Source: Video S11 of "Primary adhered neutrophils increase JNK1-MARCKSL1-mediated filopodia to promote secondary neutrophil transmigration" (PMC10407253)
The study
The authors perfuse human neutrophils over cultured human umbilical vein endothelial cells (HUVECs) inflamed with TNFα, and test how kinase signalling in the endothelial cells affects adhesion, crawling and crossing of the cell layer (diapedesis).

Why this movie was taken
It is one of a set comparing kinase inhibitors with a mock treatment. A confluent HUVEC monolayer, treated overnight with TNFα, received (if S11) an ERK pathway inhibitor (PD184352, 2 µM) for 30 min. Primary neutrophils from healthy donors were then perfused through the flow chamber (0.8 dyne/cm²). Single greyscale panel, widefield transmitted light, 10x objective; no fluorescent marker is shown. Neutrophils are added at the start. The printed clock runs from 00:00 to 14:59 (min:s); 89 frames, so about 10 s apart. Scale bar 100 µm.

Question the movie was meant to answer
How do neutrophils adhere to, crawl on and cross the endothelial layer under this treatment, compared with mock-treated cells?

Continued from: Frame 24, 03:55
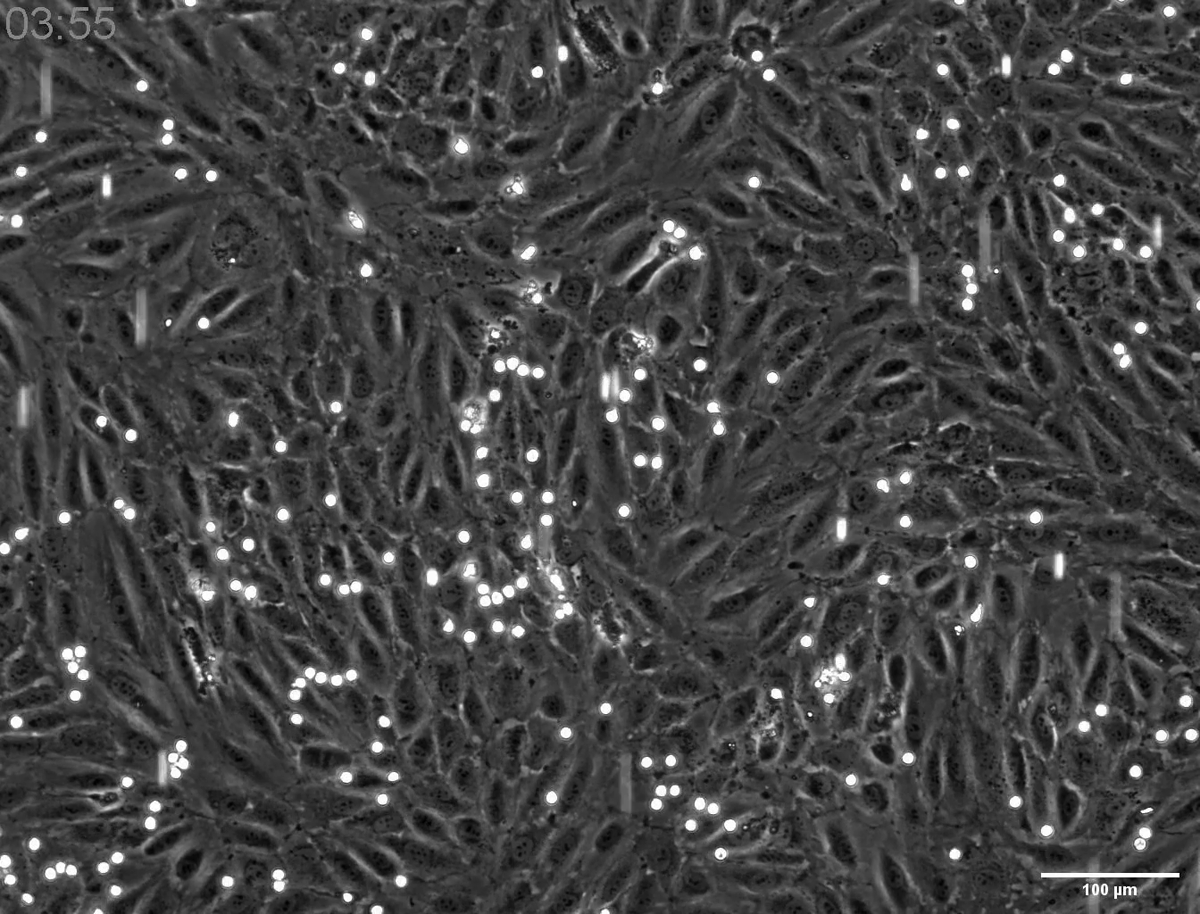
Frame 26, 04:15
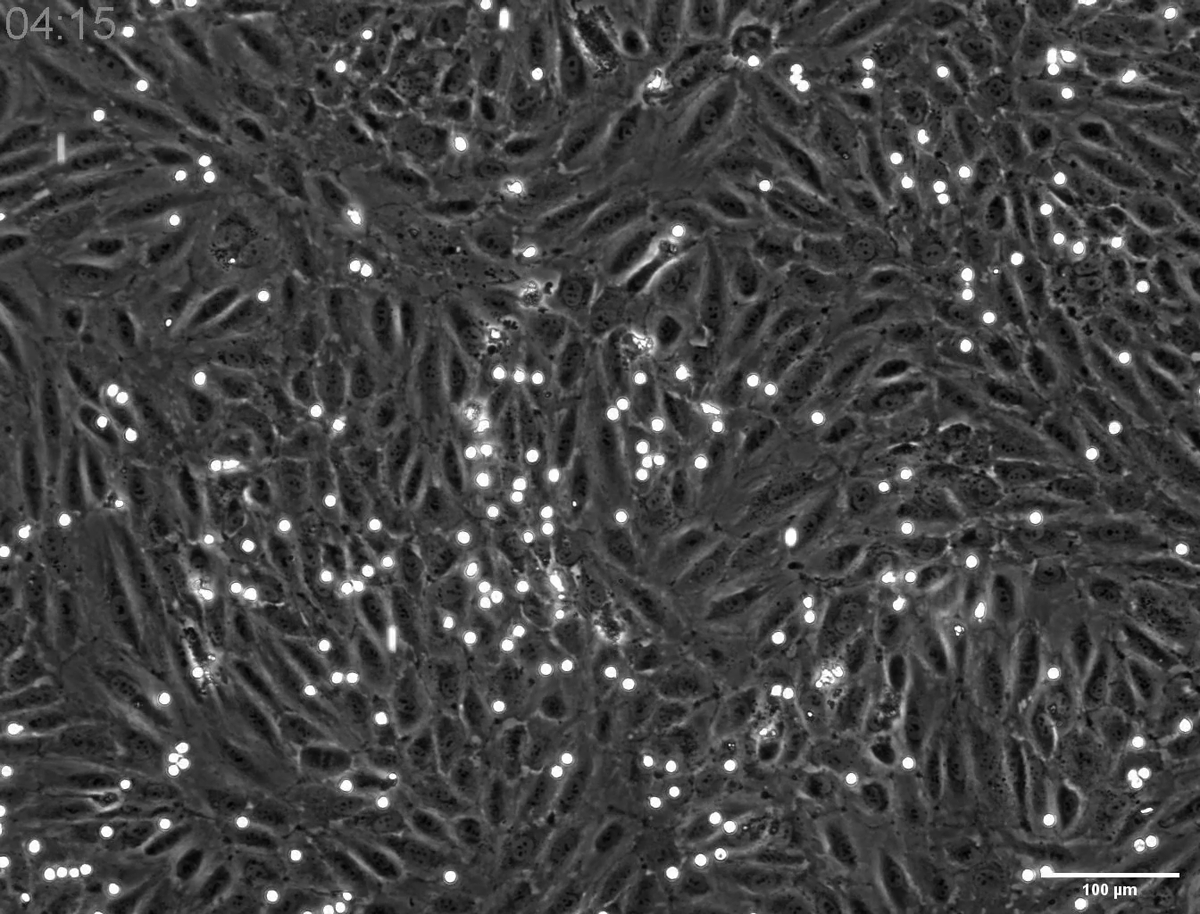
The endothelium is probably admitting its first neutrophil. In the left field, a held neutrophil is still round and bright at 03:55; by 04:05 a small dark lobe lies beside it, and by 04:15 only a small bright remnant sits on an angular dark body at the same spot. This is what a cell pushing through and flattening beneath the layer would look like, although tight spreading on top could resemble it.

Other arrested neutrophils are converting adhesion into shape change. In the central field, one that was round at 03:55 becomes angular and then stretches to about 15 µm by 04:15, while it and its adjacent partner stay in place, probably actin-driven spreading after chemokine and integrin activation. It is still bright and not clearly crawling.

Capture and loss on the endothelium are close to balance: the number of attached cells changes little, and fewer long streaks suggest a temporary dip in delivery. Weakly held cells still leave. A loose group near the lower left is gone by 04:05, and the curved string of about six falls to about three, so calling such groups growing nuclei was premature. A nearby compact cluster of about four holds, while the old trio keeps two cells in place. The HUVEC layer remains confluent.

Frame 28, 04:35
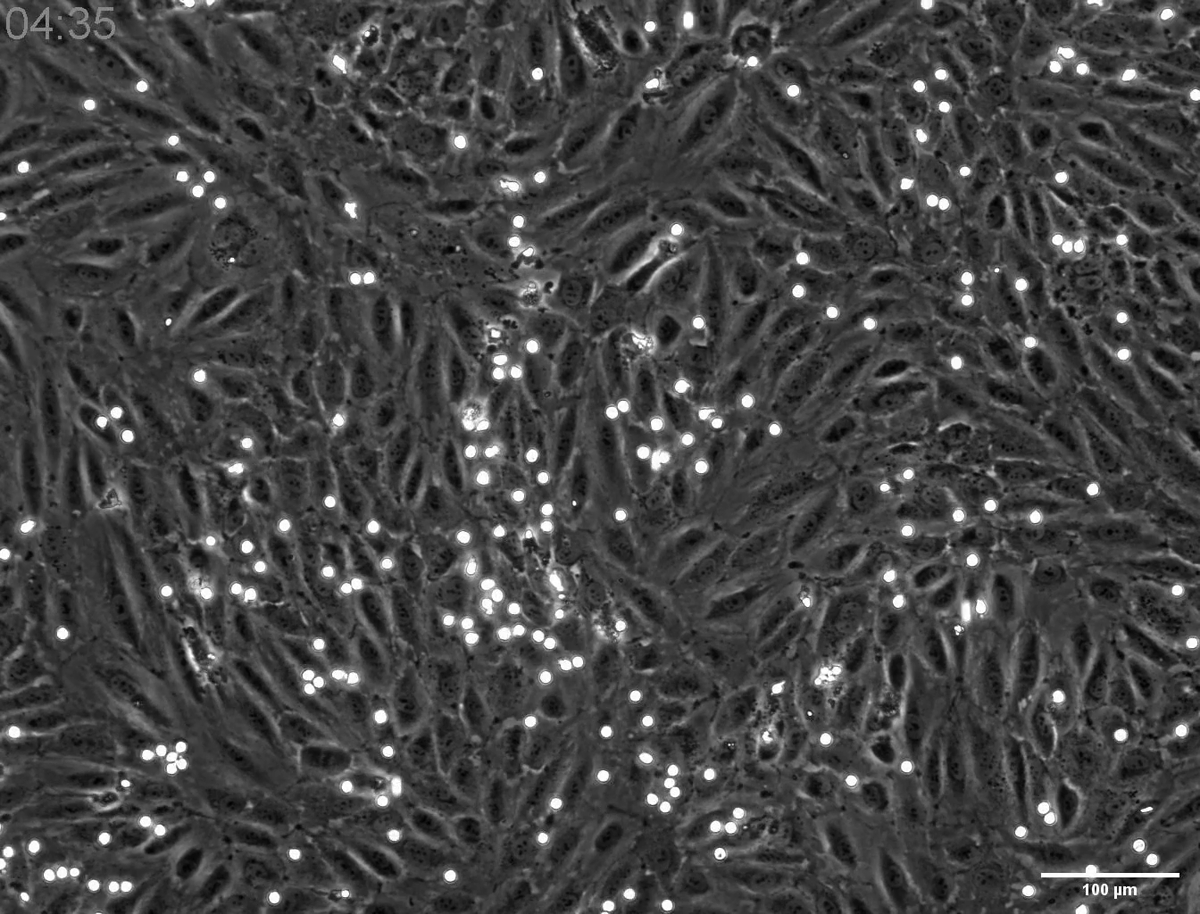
A few neutrophils are now probably crossing the endothelium, at separate sites. The left-field cell that kept only a bright remnant at 04:15 is wholly dark by 04:35, about 30 s after its dark lobe first appeared. In the central crowd, a held neutrophil that was still compact and bright at 04:15 shows a dark body beneath a bright cap at 04:25 and 04:35. Right of centre, one neutrophil keeps its place as its close neighbour leaves, and by 04:35 its bright part has shrunk beside a pale-bordered dark lobe. Engaged ICAM-1 and loosened VE-cadherin contacts would allow this, but neither is labelled.

Others are only changing shape. Close to a granular endothelial body, one turned from round to angular and then tapered without moving away, as chemokine and β2-integrin signals reorganising actin would produce. The cell that stretched at 04:15 has shortened again, so its polarity was not yet stable.

The attached total changes little, but capture remains clustered: a four-cell group near the lower left held, then gained about two neighbours between 04:25 and 04:35. More neutrophils also fill a loose arc in the central crowd, while some single cells nearby hold position. Recruitment beside bound cells is plausible, though the new contacts may not last.

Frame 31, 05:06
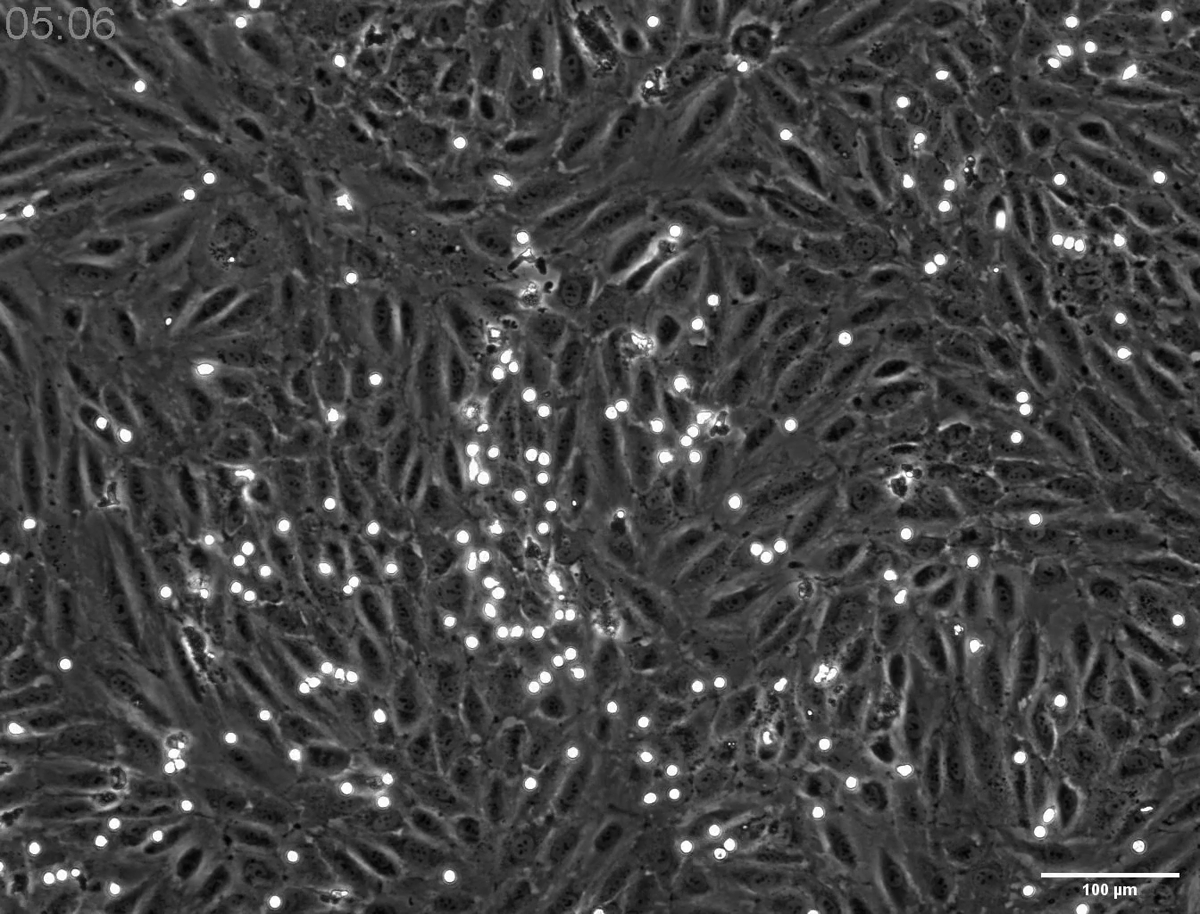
Neutrophils are now crossing the endothelium at more sites. Beside the central crowd, a single neutrophil was still round and bright at 04:46. By 04:56 its bright part had shrunk and a dark lobe lay next to it, and by 05:06 a small bright cap remains on a larger dark body at the same spot. This fits a cell pushing beneath the layer while its rear stays above, as ICAM-1 signalling and loosened VE-cadherin contacts would allow. Tight flattening on top could look similar. Another dark cell appears at the edge of the neighbouring cluster, and a third, further right, is irregular and partly dark from 04:46. The two cells already dark at the left and in the central crowd stay dark, so the change is lasting.

To the left, another neutrophil widens and gains a pale margin, consistent with spreading. Meanwhile weakly held cells leave: the upper-left row falls from about six to two, and the lower central group thins. The round, bright population has started to fall, by roughly a tenth, through both release and crossing. Crossing under this treatment needs the mock for comparison.

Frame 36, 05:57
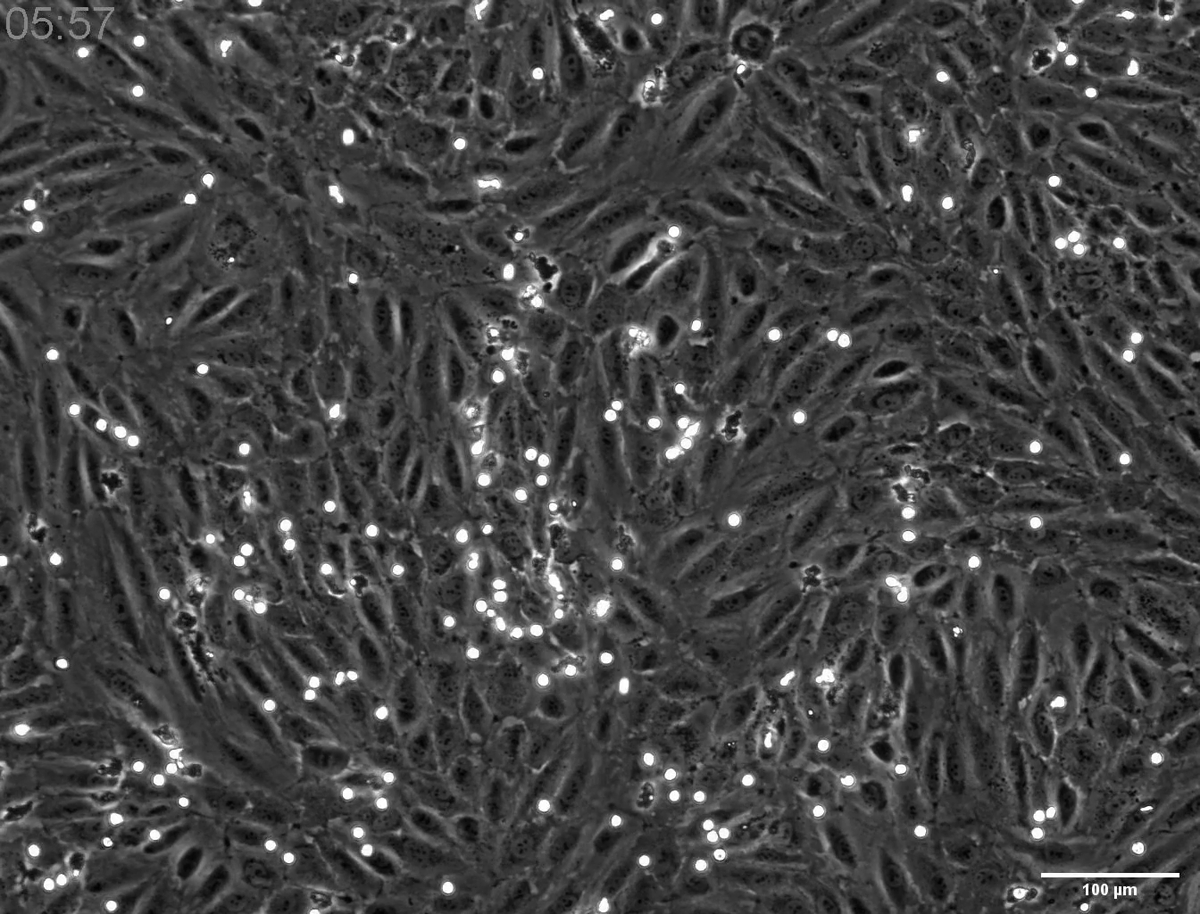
Crossing of the endothelium is now probably under way at many sites. The clearest case is a neutrophil in the lower centre that stays round and bright until 05:27 without moving, then shrinks, shows only a bright remnant on a dark body at 05:47, and is wholly dark by 05:57. That is about 20–30 s for the cell body to pass through, as expected once junctions or the endothelial surface open locally.

The three candidates from 05:06 support this. The capped neutrophil lost its cap by 05:16 and its dark body stayed. The one further right became fully dark and lobed, and the one at the cluster edge shifted about 9 µm, possibly crawling beneath the layer. Other held cells at the left also darkened. Flattening on top remains possible for single cells.

The bright population thins modestly, through darkening and also detachment: a loose trio left within 10 s. The endothelium stays confluent, so openings are probably small and brief. If ERK signalling is blocked, crossing still proceeds.

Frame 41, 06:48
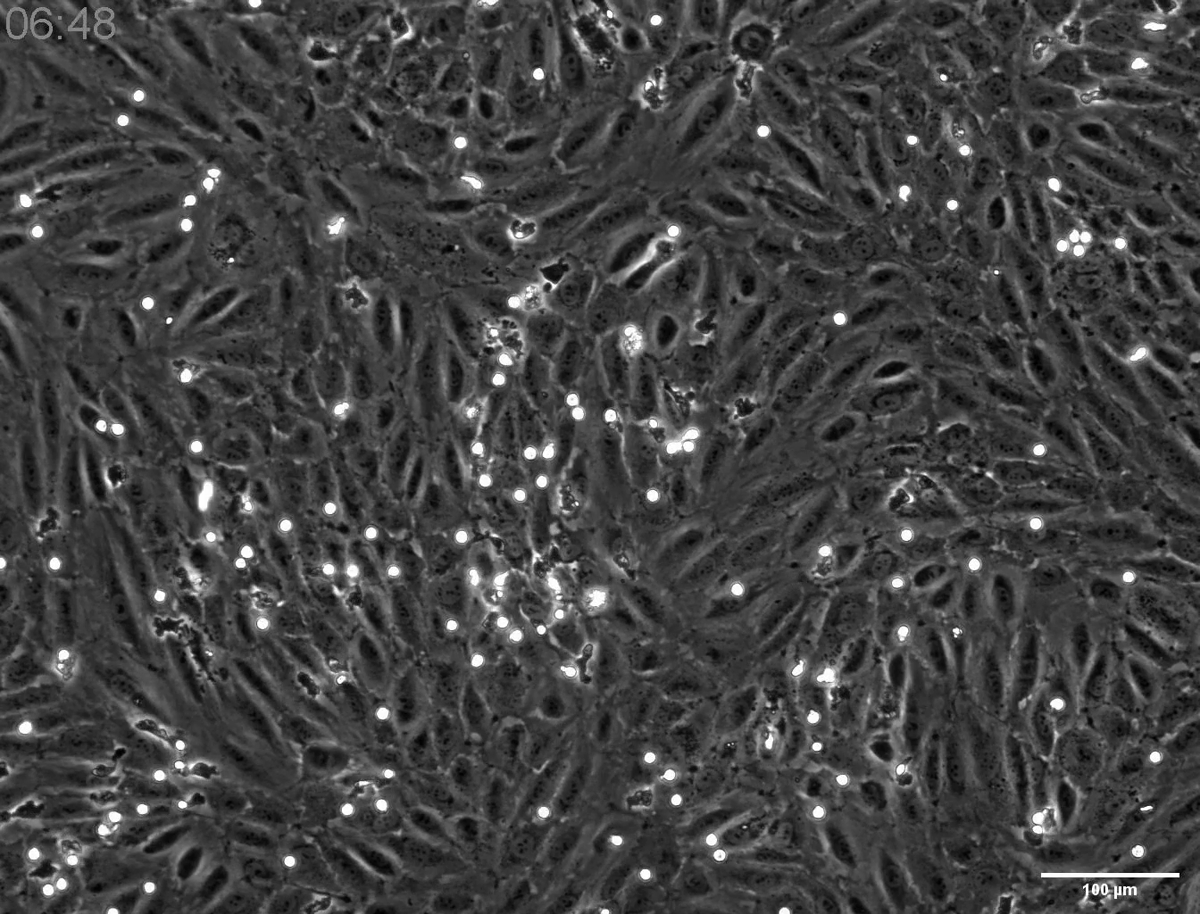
Crossing is now outpacing stable capture, and neighbouring neutrophils are crossing one after another. In the small group between the central crowd and the lower-left cluster, two already shrunken cells have given way to a dark body with bright remnants by 06:18. About 25 µm away, a neighbour still round at 06:18 shrinks by 06:28, is largely dark by 06:38 and ends as a dark, lobed cell: again about 30 s. A shared permissive patch of endothelium is plausible, with ICAM-1 signalling loosening nearby junctions, but chance timing is possible.

Further right, single round neutrophils have also turned dark nearly in place. An older dark body at the left widens and extends about 10 µm, probably spreading or crawling beneath the layer, though several cells could be merging there.

The bright population falls, partly by detachment: a lower-central group swells at 06:18 and largely disperses by 06:28. Some neutrophils, including the upper-right cluster, stay round, so arrest does not lead promptly to crossing. The endothelium remains confluent.

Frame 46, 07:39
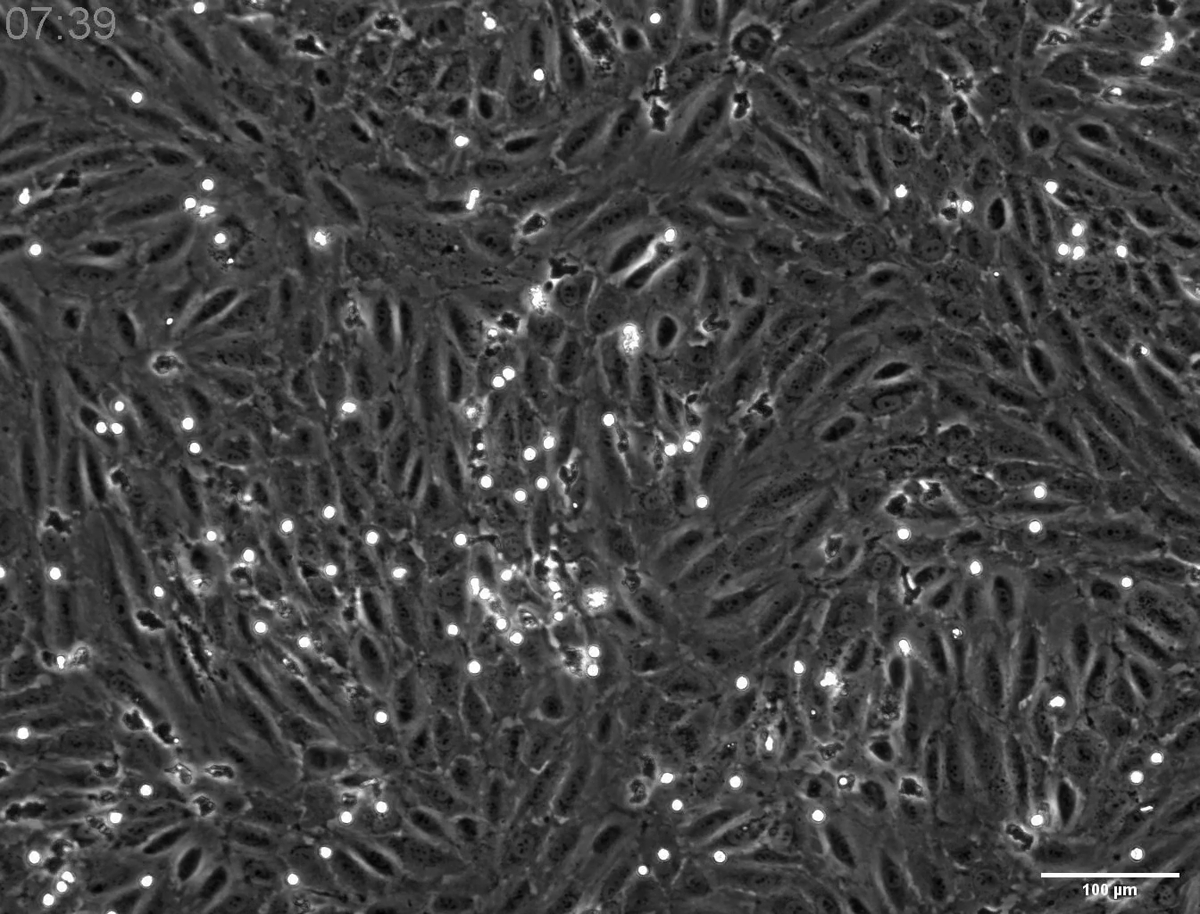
Neutrophils that have probably crossed are now crawling beneath the endothelium, the step after diapedesis. In the left-centre field, a dark cell separates from the wider dark body it had merged with and shifts about 13 µm across the flow axis by 07:39, which drag alone would not produce. Another dark neutrophil, nearer the central column, lengthens, moves about 10 µm and loses contrast, probably spreading thinly between the HUVECs and their substrate. Crawling on top is harder to reconcile with their darkness, but is not excluded.

New crossings continue. In the central column, one neutrophil stays round in place until 07:19, has shrunk by 07:29 and leaves small dark bodies by 07:39, matching the earlier 20–30 s. At the lower edge of the central crowd, another shrinks against an already dark cell by 07:29, adding to a dark patch there. Dark lobed cells also replace bright ones near the upper right and lower left.

Bright cells fall further, although capture persists: one arriving by 06:59 creeps downstream about 10 µm without spreading. Several central-left neutrophils and most of the upper-right cluster stay round, so the delay before crossing differs widely between cells. The layer remains confluent.

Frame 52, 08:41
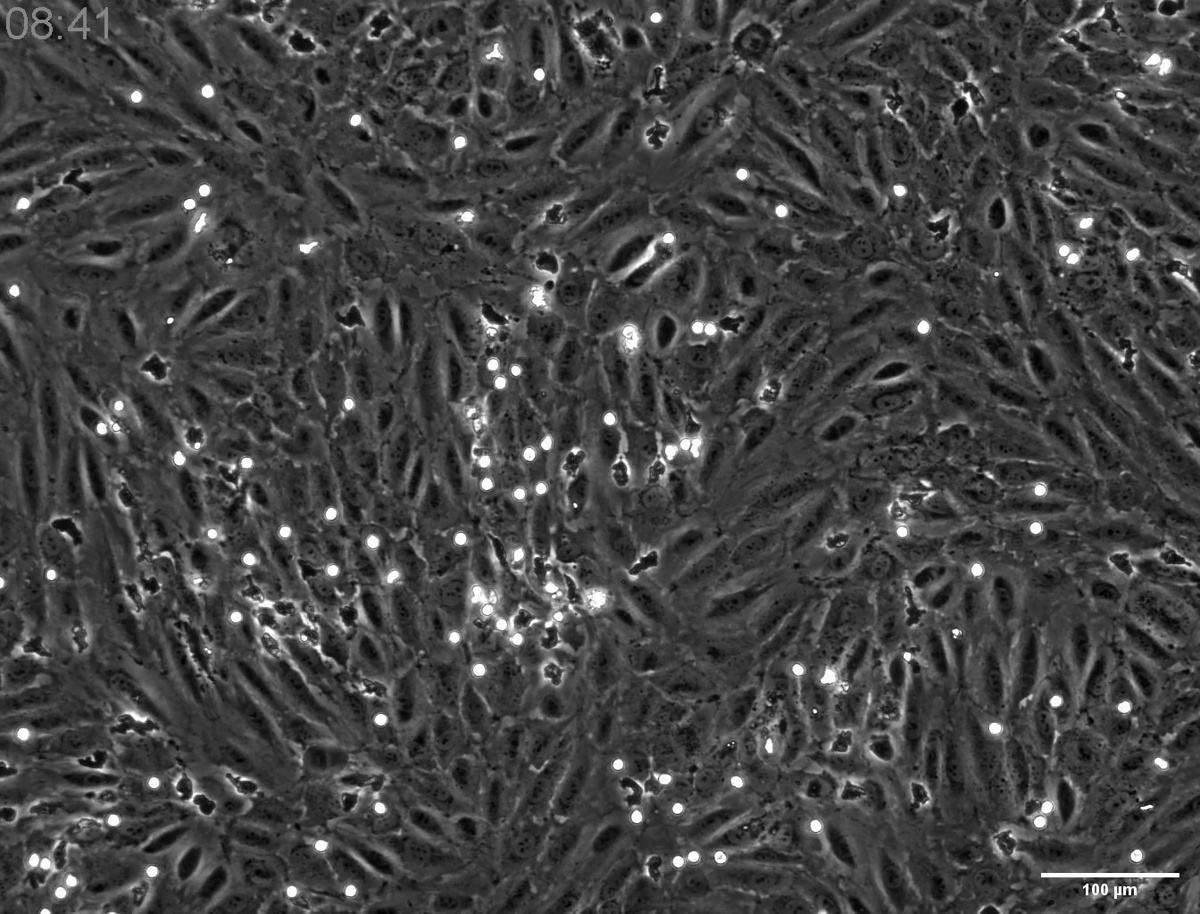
Crossing now keeps step with resupply, so neutrophils build up beneath the endothelium while the round population above changes little. In the left-centre group, one neutrophil holds its place until 08:00, is a small bright remnant on a dark body by 08:10–08:20 and is dark by 08:31. More dark bodies line up there, which supports the idea of permissive patches of endothelium, perhaps locally loosened by earlier crossings.

Contact with such a patch does not guarantee crossing. At the lower right edge of the central crowd, two round neutrophils touch a dark, lobed patch at 07:39, have left it by 07:50 and appear to roll on together downstream at roughly 3 µm/s. The patch, already dark before they arrived, resolves into two dark bodies by 08:10, as crossed cells moving apart would.

Right of the central column, two dark cells become larger and compact by 08:10. By 08:41 one trails a thin process about 25 µm long, probably a stretched uropod slow to release. Other dark cells shift about 15 µm, some across the flow axis, consistent with crawling beneath the layer. Many central-left cells remain round in place, and the layer stays confluent.

